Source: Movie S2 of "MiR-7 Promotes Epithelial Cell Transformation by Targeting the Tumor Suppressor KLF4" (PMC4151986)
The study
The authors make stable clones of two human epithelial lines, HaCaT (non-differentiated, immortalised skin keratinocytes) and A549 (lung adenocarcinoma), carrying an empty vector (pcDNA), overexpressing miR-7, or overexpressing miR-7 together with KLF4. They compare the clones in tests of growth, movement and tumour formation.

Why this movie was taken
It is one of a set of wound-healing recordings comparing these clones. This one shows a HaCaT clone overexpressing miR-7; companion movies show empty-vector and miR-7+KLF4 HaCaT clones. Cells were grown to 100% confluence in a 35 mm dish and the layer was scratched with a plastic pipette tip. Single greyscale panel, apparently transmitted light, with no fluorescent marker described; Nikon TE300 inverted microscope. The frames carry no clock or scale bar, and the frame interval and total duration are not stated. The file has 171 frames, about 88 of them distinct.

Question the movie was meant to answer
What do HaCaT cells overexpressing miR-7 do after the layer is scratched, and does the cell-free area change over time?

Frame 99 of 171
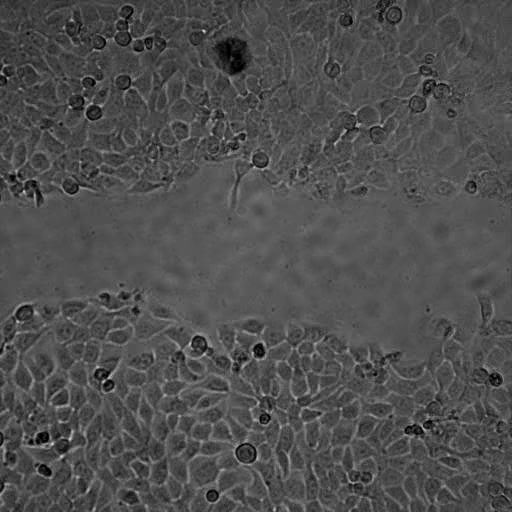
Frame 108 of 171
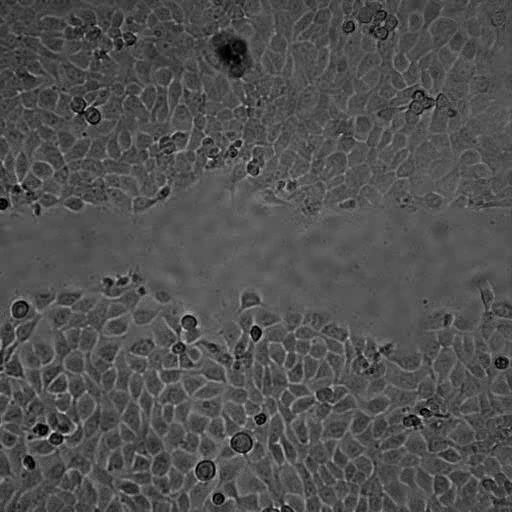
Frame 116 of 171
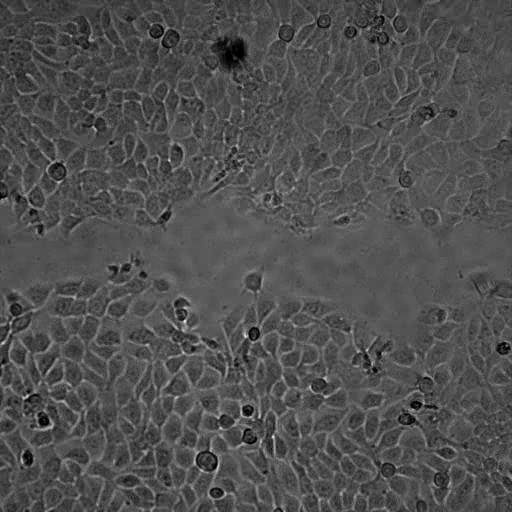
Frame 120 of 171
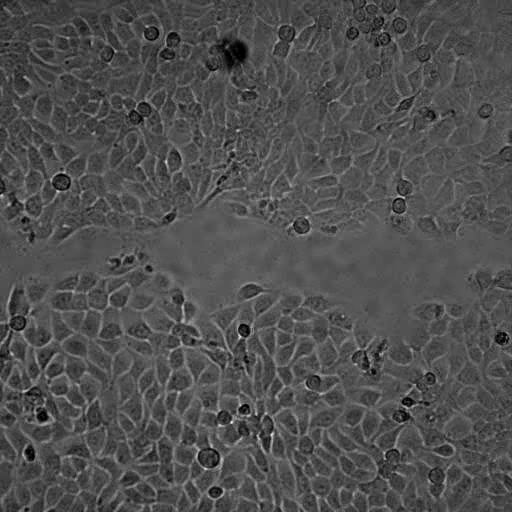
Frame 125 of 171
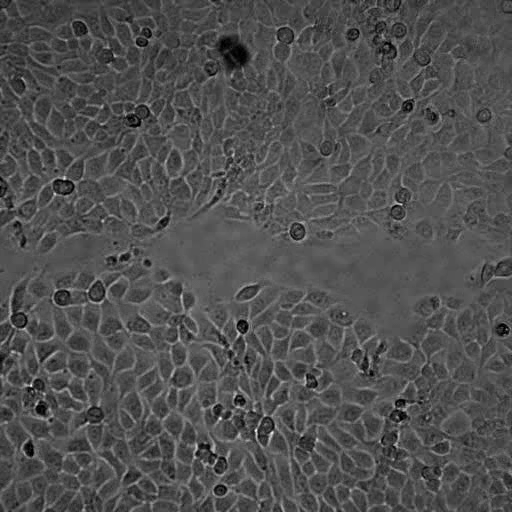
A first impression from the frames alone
One small site acts in turn as a rounding site, a rosette of converging borders, and a cluster of about five round cells. Seen: a cell rounds here at about frame 98, at 112 hangs by a straight bright strand from a hub of converging borders, and is replaced by small bodies at about 116. A hub of straight borders remains visible nearby through 137. Two round cells lie within about a cell of it at 142, further round or two-lobed bodies follow at 146-161, and a cluster of about five ends the movie at 167-171. The notes describe these separately; their shared location is what deserves attention. Inference: this could be a persistent tension focus, repeated divisions in one related group, or a patch losing adhesion and starting to be extruded. The rosette precedes the late rounding, so late rounding alone does not explain it. The site drifts with the sheet, so continuity is probable, not proven.

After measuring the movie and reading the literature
Border hub, then round-cell clump at one site
At one moving spot in one healing skin-cell sheet, a cell divided, cell borders converged like a star, and a clump of about five round cells formed later, but the round cells had at least two different sources and a similar clump formed without an obvious star in another clone.

What could not be tested comes first: there is no death, nuclear, tension or z information, and I did not follow other hubs to ask how often they precede rounding. The claim is therefore about one site in one movie.

The three events do share that site. The movie has only 40 distinct images. Flow from the border hub at frame 107 ends inside the frame-171 clump, and 3 of 3 other seeds agree, although flow lags the hand-marked hub by 8-13 px at frames 132-141.

The first round cell emerges beside scratch debris at 94-98, stands on a straight strand by 115, becomes two touching bodies at 119 and leaves two flattened cells by 124-137. It is a completed division; the reader's "small bodies" are its progeny.

The rosette is real: its radial-border score ranks first in 5 of 9 images from 107 to 141, but 25th at 119 and 12th at 141, and it is lost by 149. Similar maxima occur in 2 of 2 HaCaT companion movies. Local flow reverses sign, converging in some images and spreading in others; tension was not measured.

The late round cells have at least two sources. One hub cell is round in 8 of 8 late images at the loose threshold, 6 at the strict one; 11-18% of tracks last 7 or more, so this is long but not rare. A second compact cell is round at 145-149. A separate flat neighbour rounds at 158-166 and smaller bodies follow at 171. Death, extrusion and a second division here are inferences. Earlier kinship is possible, since a division at 51-59 preceded the compact cells, but bodies at 154-171 cannot be fully linked.

The clump of at least five is seen by eye. The detector finds five loosely and one strictly. None of 1486 random points ends with five, but 16 of 98 points begun on round cells also keep a round cell nearby in all eight late images, and the site was chosen afterwards. In S3, two long-standing round bodies and a newly rounded neighbour make a similar clump with no obvious rosette by eye.

The paper reports closure and migration only. The nearest opened work describes rosette-like contacts around mitoses, and another, neighbours expelling a dying cell. Left as new is the order of events at one site. Ordinary events in a crowded, damaged patch remain the best reading, at about 60%.

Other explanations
1) Persistent tension focus causing later rounding (about 15%). For: hub first in 5 of 9 images and before the rounding; flow divergence is low at f115 (14th percentile) and in 5 of 6 images f145-166 (1st-21st; 59th at f154). Against: divergence is high at f119-124 and f137-141 (89th-98th), so it is not a steady sink; the measure had no positive control and rounding or division also alters it. Needed test, ablation or a tension marker: cannot be run. 2) Repeated division in one related group as whole cause (about 8%). For: small compact cells follow the f51-59 division and flow from there ends in the clump. Against: the f119 progeny did not supply the first late round cells and the f158 cell is a separate flat neighbour. Needed test, full lineage: fails at f154-171. 3) Loss of adhesion, live extrusion or a multilayer focus as whole cause (about 10%). For: the paper mentions miR-7 cells growing on top of each other in its A549 growth test, data not shown. Against: a similar clump in the miR-7+KLF4 movie. Needed test, z: absent. 4) Unrelated cells passing through (about 5%). For: 16 of 98 round-cell points also show a round cell in all 8 late images. Against: four flow seeds all end in the clump. About 2% is left for anything else. Duplicate frames or compression do not explain it: the stages span several distinct images.

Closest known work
Nearest opened: PMC12324399 (passages). In mouse intestinal organoids mitotic cells shrink basally, frequently with a transient rosette-like contact pattern (33 divisions imaged), and it cites thin tethers of displaced mitotic cells. Same: division, strand, converging contacts. Differs: basal plane of organoids, transient, no later clump. Also opened: PMC7810754 (passages), MDCK neighbours crawl towards and expel a laser-killed cell by lamellipodia and purse-string; same: neighbours converging on a cell that may be leaving; differs: marked death, no prior division. Abstract only: PMC11500814 (tension model of rosettes), PMC10112887 (model linking extrusion to orientation defects), PMC12571905 (crowding extrusion), PMC6224566 (mitosis-like extrusion of Src cells). Left as new: only the order division, hub, clump at one scratch-margin site, n = 1.

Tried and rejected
Steady inward flow to the hub: not found, sign changes (no positive control). Rosettes limited to miR-7: rejected, similar maxima in 2 of 2 companions; sites scoring above 27 numbered 18 here, 25 in S1, 7 in S3 over 18 images each. Rosettes near dark debris: 17 vs 9% random here, 23 vs 15% in S3, 74 vs 34% in S1; suggestive only, because bright halos can feed the score. TV-L1 flow gave no output and was replaced by ILK flow. One script failed on a software argument and was rewritten. The round-cell detector over-calls at the loose threshold. NOT RUN: fate of all other high-scoring hubs (the test that prediction needs), rosette score at the S3 clump, and a persistence control for other vertices. Image interval is not stated, so durations are in images.

